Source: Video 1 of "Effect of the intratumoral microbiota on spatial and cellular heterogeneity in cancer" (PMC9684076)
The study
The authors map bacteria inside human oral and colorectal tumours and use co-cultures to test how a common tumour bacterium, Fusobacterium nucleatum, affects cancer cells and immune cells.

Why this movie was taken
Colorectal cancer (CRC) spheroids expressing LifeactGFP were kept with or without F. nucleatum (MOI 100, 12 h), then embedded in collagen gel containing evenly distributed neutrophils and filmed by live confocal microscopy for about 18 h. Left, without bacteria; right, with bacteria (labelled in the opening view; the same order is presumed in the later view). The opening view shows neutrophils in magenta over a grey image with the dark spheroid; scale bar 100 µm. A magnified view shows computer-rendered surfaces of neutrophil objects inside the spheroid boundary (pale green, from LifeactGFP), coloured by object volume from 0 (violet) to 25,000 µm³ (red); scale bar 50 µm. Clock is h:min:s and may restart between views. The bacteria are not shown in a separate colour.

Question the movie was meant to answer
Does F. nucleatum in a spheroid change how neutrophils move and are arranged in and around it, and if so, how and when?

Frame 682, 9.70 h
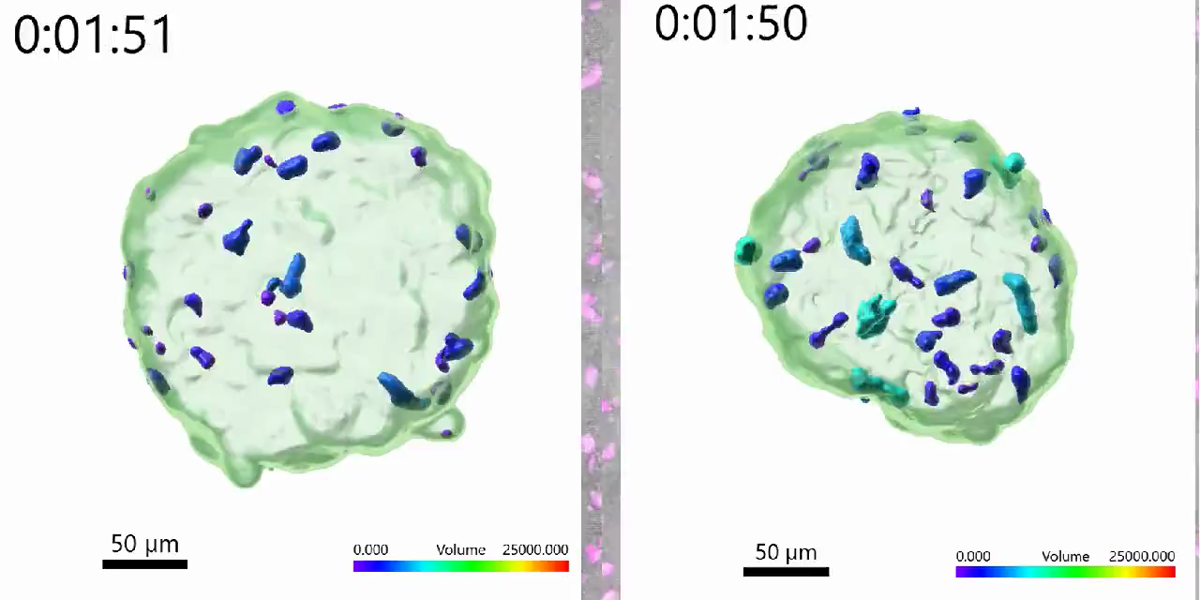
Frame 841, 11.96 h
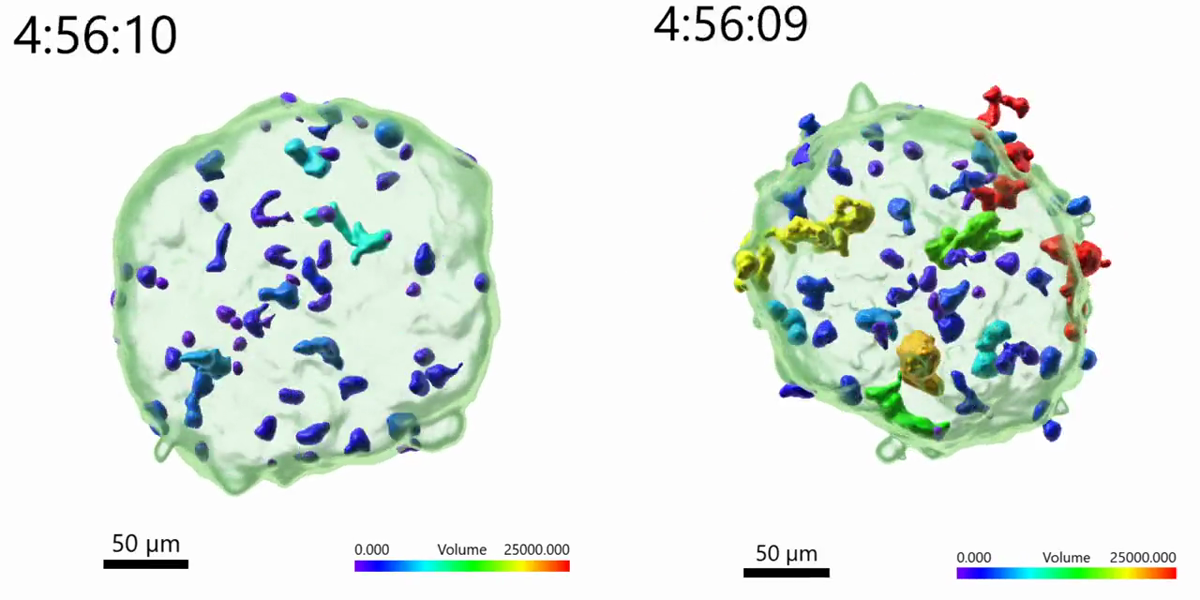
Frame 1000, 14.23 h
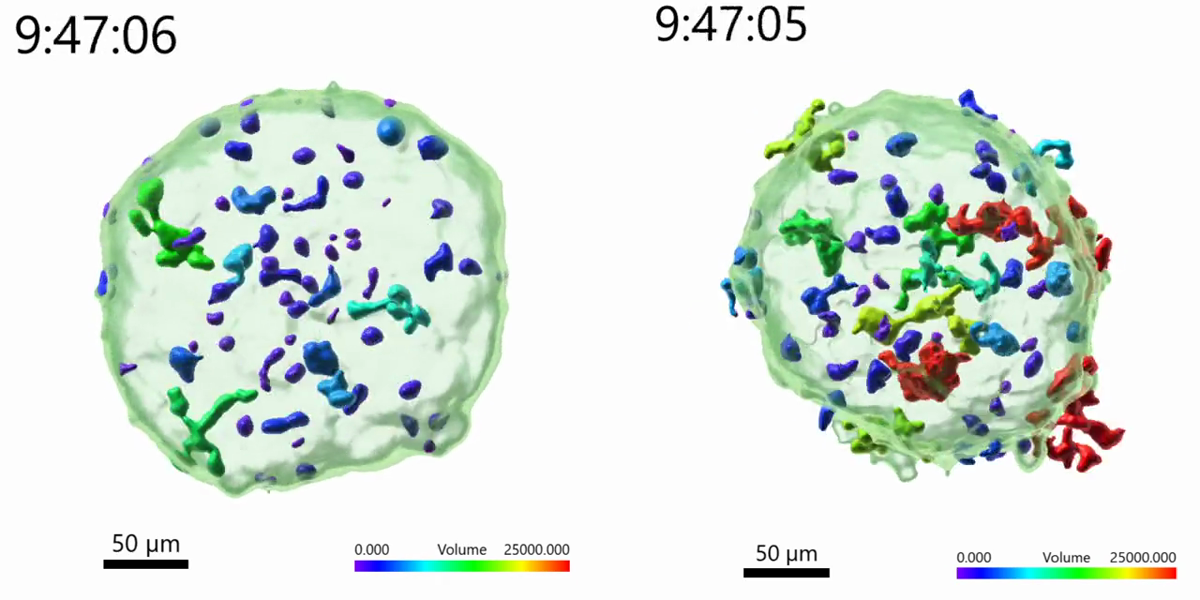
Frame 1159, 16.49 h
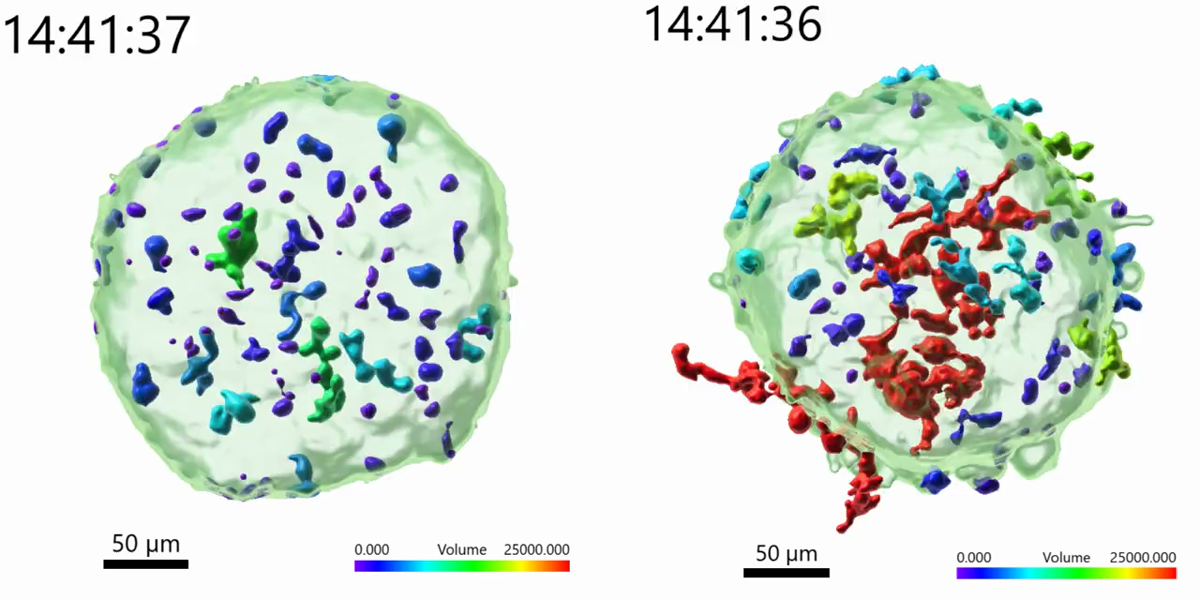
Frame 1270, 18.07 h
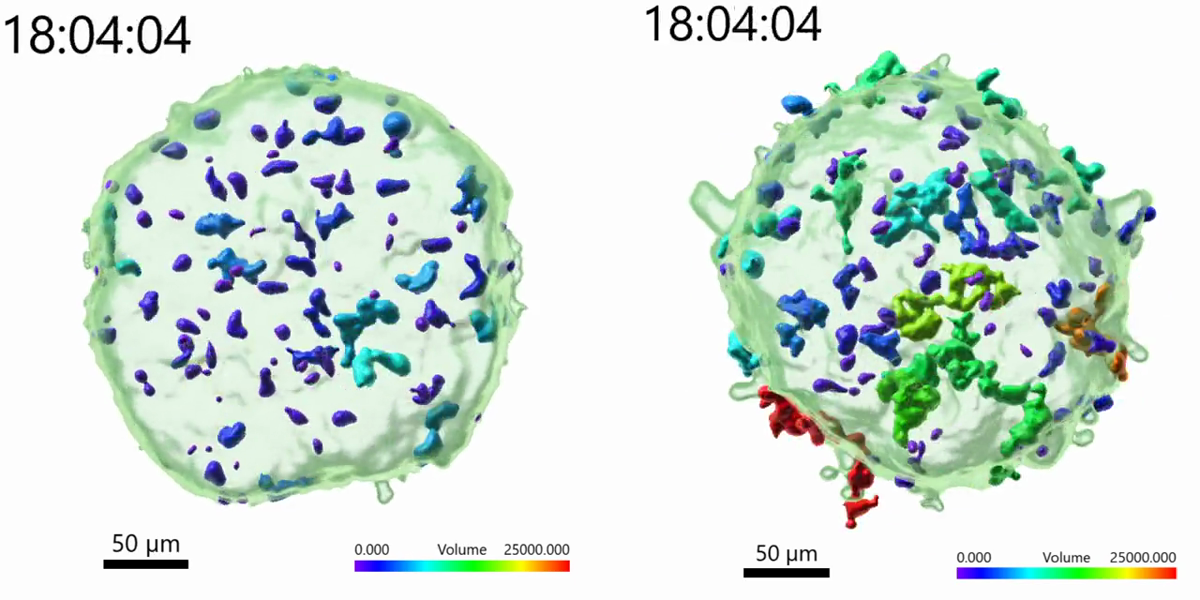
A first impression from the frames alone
Some large neutrophil clusters are rings around an unlabelled, roughly cell-sized gap. Seen: several of the largest rendered clusters are open loops, not solid balls: a loop reaching outside the left flank at 2:32, a triangular ring on the right flank at 6:57, and holes within the lower-body focus near 14:41-14:45. Some gaps are roughly a cell or so wide by eye. Inference: neutrophils may be encircling an object without their label, such as a tumour cell, a dying cell or a bacterial aggregate. A swarm converging on a target would make such a shape, and it would place the unseen target. The lower-body focus is globular near 4:45 and holed late, which could mean that its centre was cleared or its neutrophil label lost. Chance closure of branched chains is the main alternative.

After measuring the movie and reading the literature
Ring-shaped neutrophil clusters are mostly chance closures
Loops with cell-sized gaps do appear in rendered neutrophil clusters of one infected tumour spheroid, but 115 of 136 gaps last a single sampled frame and they are no commoner than in randomly joined cells, so they do not show that neutrophils encircle a hidden target; one ring lasted about 22 minutes or more and stays unexplained.

The deciding tests could not be run: no channel shows what lies in the gaps, and there are no optical sections. What follows tests only whether the gaps behave as a hidden target would make them, in one infected spheroid.

The loops are in the render at three of the four quoted sites. The left-flank loop at 2:32 encloses 305 µm2, the right-flank ring 59 µm2, the lower-body gaps 65-118 µm2, rimmed almost wholly by one object colour. At about 16:54-16:57 the central mass is an open branched chain. There are 136 gap records of 50 µm2 or more on the infected side and 8 in the control; 74 of the 136 have mixed-colour rims.

A target should keep neutrophils out for a while. But 115 of 136 records were enclosed in one kept frame only. In the roughly 34 gaps that could be matched, neighbouring frames filled the gap more than open controls (0.34 against 0.25). A smaller rerun with 8 gaps was mixed: at one of three lags the gaps were emptier than controls. Synthetic cores kept empty were recovered. The largest quoted loop lasts one frame, with separate prongs before and after, and fluorescence near that time shows several pale cells beside a solid mass.

A target should also make gaps commoner than chance. Cell shapes stuck together at random to the same area gave more gaps per large cluster (1.68) than the 66 real ones (0.68), with similar compactness. Scattering cells without clustering gives fewer gaps than seen (0.62 against 0.89 per frame), but omits the clustering the paper already reports.

Hollowing of the lower focus is not supported: its fluorescence remains dense near 14:41, with the loop attached beside it.

One site resists. Beside that focus a gap about 9-12 µm wide stayed enclosed for five kept frames, about 22 minutes, and looked ring-like for about 44. I did not test how often chance would give one such ring. Its contents are unknown; inside a spheroid, gaps between neutrophils will usually hold tumour cells anyway (inference).

The source reports clusters and volumes, not loops. Its labelled co-culture figure shows bacteria overlapping compact clusters. The other two movies lack neutrophils. Swarming around dead or microbial targets is established; these loops add no reliable evidence of one. Seen: short-lived loops. Inferred: chance closure, merged by rendering and flattened by projection.

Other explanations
1. Neutrophils encircling an unlabelled object: about 10% for the class, perhaps 30% for the single persistent ring. For: cell-sized gap in five successive frames beside a long-lived focus. Against: 115 of 136 records are single-frame; no excess over the aggregate null. No target is imaged. Brief encirclement shorter than the frame interval is not excluded. 2. Centre of the focus cleared or label lost: about 5%. Against: raw focus remains dense beside the loop. 3. Surface/threshold effects (separate cells bridged): a contributor. For: at frame 763 raw shows separate pale cells where the render shows one loop, though the best-matching raw frame is not exactly the same time. Against: outlines and raw projection agree broadly, r=0.67-0.71. 4. Overlap in projection: 74 of 136 records have a mixed-colour rim, so are not one object; not separable without the z-stack.

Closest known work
Nearest opened: PMC9684076 (source): same clusters, volumes and timing; only the loop geometry, its short life and the null comparison are added here. PMC7372224 (passages opened): neutrophils cluster at a necrotic wound core and respond on contact; same idea of a central target, but zebrafish with a visible target. PMC10777075 (passages opened): confocal imaging inside swarms on patterned targets; known target. PMC9038224 (passages opened): review; swarming around dying cells or microbes, macrophage 'cloaking'. Abstract openings only, not opened: PMC8298094, PMC7184738, PMC7804120 on HL-60 swarming. None seen reports transient empty rings in tumour spheroids; the search was limited.

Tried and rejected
Vertical flip between views: rejected; best registration 0 degrees for infected, 180 for control. Unclustered null: apparent excess of gaps, but it lacks the clustering that is present. Infected/control ratio as evidence for a target: rejected, gaps rise steeply with component size. Stricter persistence rerun: only 8-13 gaps found controls, noisy; lag 2 went against my reading for all gaps; single-colour gaps were fuller than controls at all three lags (0.319 vs 0.166; 0.351 vs 0.212; 0.451 vs 0.273). A check returned no output and was replaced by 37 and 38. Not done: chance rate of one long-lived ring; 3D null; threshold variation of the original surfaces (no raw stack).

